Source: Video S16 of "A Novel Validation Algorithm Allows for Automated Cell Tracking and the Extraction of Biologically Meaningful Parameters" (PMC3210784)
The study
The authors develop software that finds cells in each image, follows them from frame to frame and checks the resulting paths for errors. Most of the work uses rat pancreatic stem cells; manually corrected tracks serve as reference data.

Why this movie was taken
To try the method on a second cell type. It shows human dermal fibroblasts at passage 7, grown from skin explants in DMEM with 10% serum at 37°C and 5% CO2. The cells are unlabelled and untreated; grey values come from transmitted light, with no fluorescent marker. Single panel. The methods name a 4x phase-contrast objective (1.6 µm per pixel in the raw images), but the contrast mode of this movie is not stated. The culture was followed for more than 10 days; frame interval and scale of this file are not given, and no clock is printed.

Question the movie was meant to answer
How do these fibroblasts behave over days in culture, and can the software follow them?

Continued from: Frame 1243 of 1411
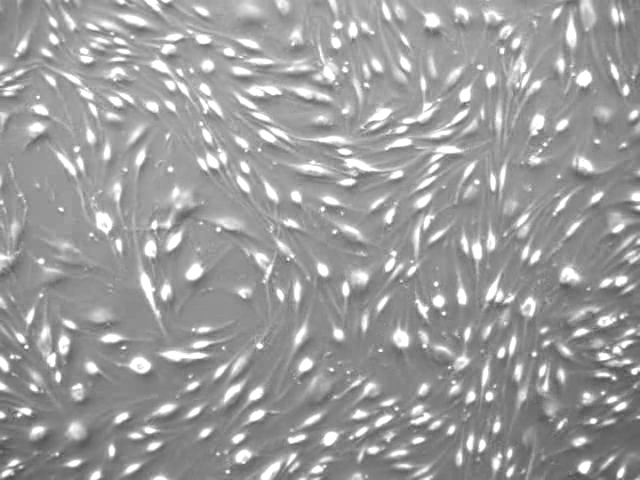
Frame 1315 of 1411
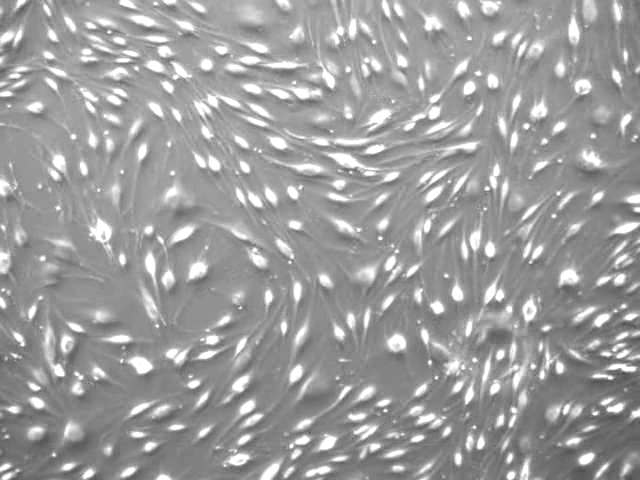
Two behaviours now coexist: spindles keep moving along shared axes and some still divide, while several compact cells draw in and become rough-edged. In the centre-left clearing, the long spindle slid farther down its anchored process while a compact oval followed behind it, so the upward creep did not last. Below the sheet's trough, a spindle apparently moved down between two upright neighbours and lies parallel to them. Along the clearing's lower border, the horizontal spindle rounded up, stayed round for about a dozen frames and was two bodies by frame 1273. This is a division, and one daughter respread as a short spindle close to its crowded neighbours.

The dark-centred cell above the clearing became irregular and brighter with short projections, and similar spiky cells appear at the lower-right junction and near the right edge. Actomyosin contraction leaving retraction fibres, or blebbing under stress, would fit; fragmentation or respreading would decide. The dark-centred cell at lower left lost its dark centre and became angular, so that feature need not mean lasting vacuolation. The upper sheet kept its curve.

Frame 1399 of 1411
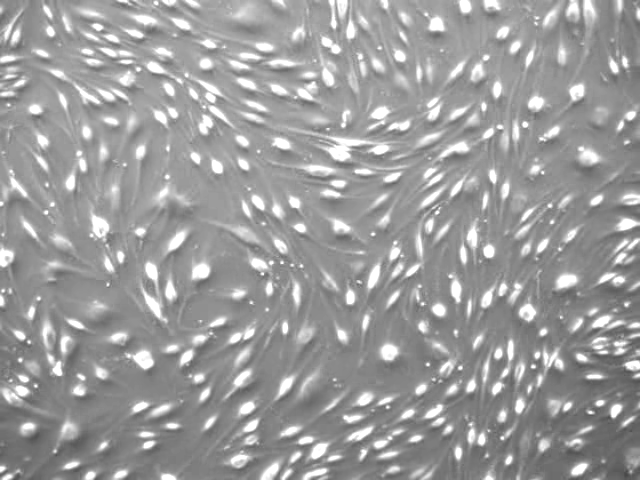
Most of the rough-edged fibroblasts from the last note are pulling in their projections without falling apart, so reversible contraction or blebbing fits better than fragmentation. The ones near the right edge and in the upper right are now smoother and more compact. At the lower-right junction, the spiky cell first condensed into a bright oval, then became angular and slightly elongated, suggesting partial respreading. Its dark-centred neighbour went the other way: a pointed spindle through most of the interval, it rounded up only late and kept its dark centre. The rough cell above the clearing is still irregular and unresolved.

Some cells still complete mitosis in this crowd. Between that rough cell and the upper sheet, a cell stayed spherical for about ten frames, stretched and was two bodies by frame 1375, and in the upper sheet another compact cell has just become two-lobed.

Where axes meet at lower right, a bare patch now sits among the converging cells, with upright spindles packed in parallel below it, so crowding keeps order without filling every gap.

At far left, oblique spindles have moved into thinly occupied substrate. In the clearing, the long spindle and its followers have almost stopped, and open space remains. The upper sheet kept its curve, so this arrangement is ordered but not fully confluent.

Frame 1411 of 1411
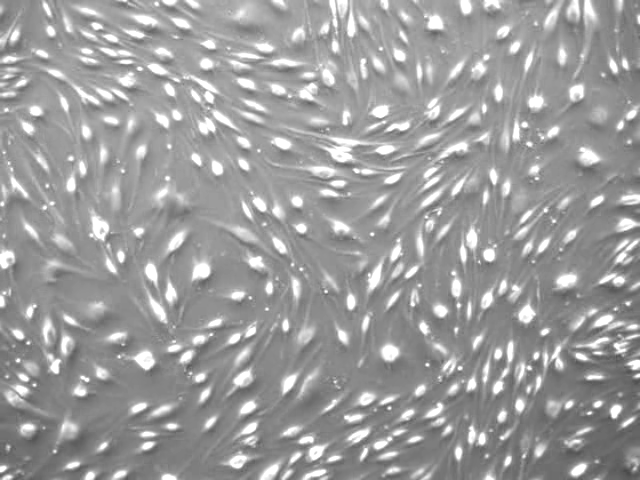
Over this last, short interval the fibroblast population holds its pattern, and most cells barely move: a typical cell body shifts only about a seventh as far in twelve frames as it did when the culture was sparse. The upper sheet, the upright spindles at lower right and the open patches stay in place. Division has not stopped, however: in the upper sheet, the two-lobed cell parted into two short bodies that drew away from each other. At far left, one spindle crawled steadily along its own axis toward the upper left by about a body length while its neighbours hardly moved. Individual cells can therefore still generate traction when the group is nearly static, probably where substrate remains sparsely occupied.

The rough, dark-centred cell above the clearing keeps its projections and neither respreads nor breaks up, so its fate stays unknown. At the lower-right junction, the dark-centred cell became compact and lost its clear dark centre, again arguing against lasting vacuolation.

Across the movie, division made a sparse culture about five times denser, while migration and probably contact guidance turned scattered spindles into curved, parallel streams. Clearings and conflicting junctions persist, so crowding favours alignment without producing uniform order or complete confluence.

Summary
Dermal fibroblasts crawl by extending actin-driven processes, gripping through integrins and pulling up the rear; these mechanisms are known from other work, not seen here. Times are frame numbers, as the interval is unknown. At frame 1, about sixty spindles lay scattered with no shared axis. By frame 181 they had dispersed and formed local chains, some trailing anchored processes that later broke into beads. Isolated spindles rounded, pinched in two and respread within a dozen or so frames (163–181, 208–214, 349–361, 355–370), and the population rose to about 115–120 cells at 358, 200 at 709 and 230–250 at 802. Growth then slowed, to just over 300 cells by 1411, although divisions were still visible to the end (1357–1375, 1396–1402). Early bundles loosened again, but the upper band kept its orientation from 535 and became a curved sheet by 802. Spindles then filled most of the oval below it (by 1129), partly through a probable division inside it (886–925), and others slid both ways along shared axes. Cells also slowed: a typical body moved about half as far per frame at 358–889 as at the start, and about a seventh as far at the end. At 1411 the sheet remained, with clearings and conflicting junctions still present elsewhere.

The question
The movie answers the question partly. It shows the behaviour well: scattered, motile spindles (frame 1) multiply and become locally aligned (709), then form a lasting curved sheet (889–1411) in which individuals still exchange places while growth and movement both fall off. Position 1 of the same experiment shows a similar rise and levelling of cell number. Mitosis is best supported early, where cells are isolated; in crowds many candidates are unproven because neighbours meet, overlap and cross the field edges, and touching cells make late counts less certain. The population did not reach uniform confluence. Without a known interval or scale, I cannot give absolute speeds or doubling times. The movie does not show whether software can follow these cells, since no tracks are drawn. It does show the likely difficulties: crowding, touching cells and rounding without division (592–853).

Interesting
1. The sheet's curve outlasts rearrangement of its cells (802–1411), whereas several star-like junctions of clashing axes dissolve (934–1129). Other fibroblasts slow as density rises, shuttle along their long axis and at high density can be described as a nematic liquid crystal near equilibrium [PMC10372565]; the slowing and two-way sliding here fit that. I am confident of the persistence and slowing, less so of the physics. Mapping orientation and defects, with and without myosin inhibition, would test it.

2. Rounding has several outcomes: quick division (163–181), respreading without division after some 200 frames as a sphere (lower left, 592–853), a late and unequal split after a long rounded phase (upper right, about 919–1147), or persistence. Rough-edged and dark-centred cells appear later (1186–1411). Prolonged mitosis, weak adhesion, stress, senescence or death could contribute; I am unsure which. Labelled histone, a viability dye, caspase reporters and senescence staining, with medium renewal as a comparison, would separate them.

3. Thin processes stay anchored while bodies move, and some leave beaded strands (181–358, 535–709). One spindle moved onto the arc of another's trailing process (454–535), so they could guide later cells, or be mere residue. I am fairly sure they persist, but guidance is a guess. Membrane and adhesion labels, plus laser cutting of strands, would test it.

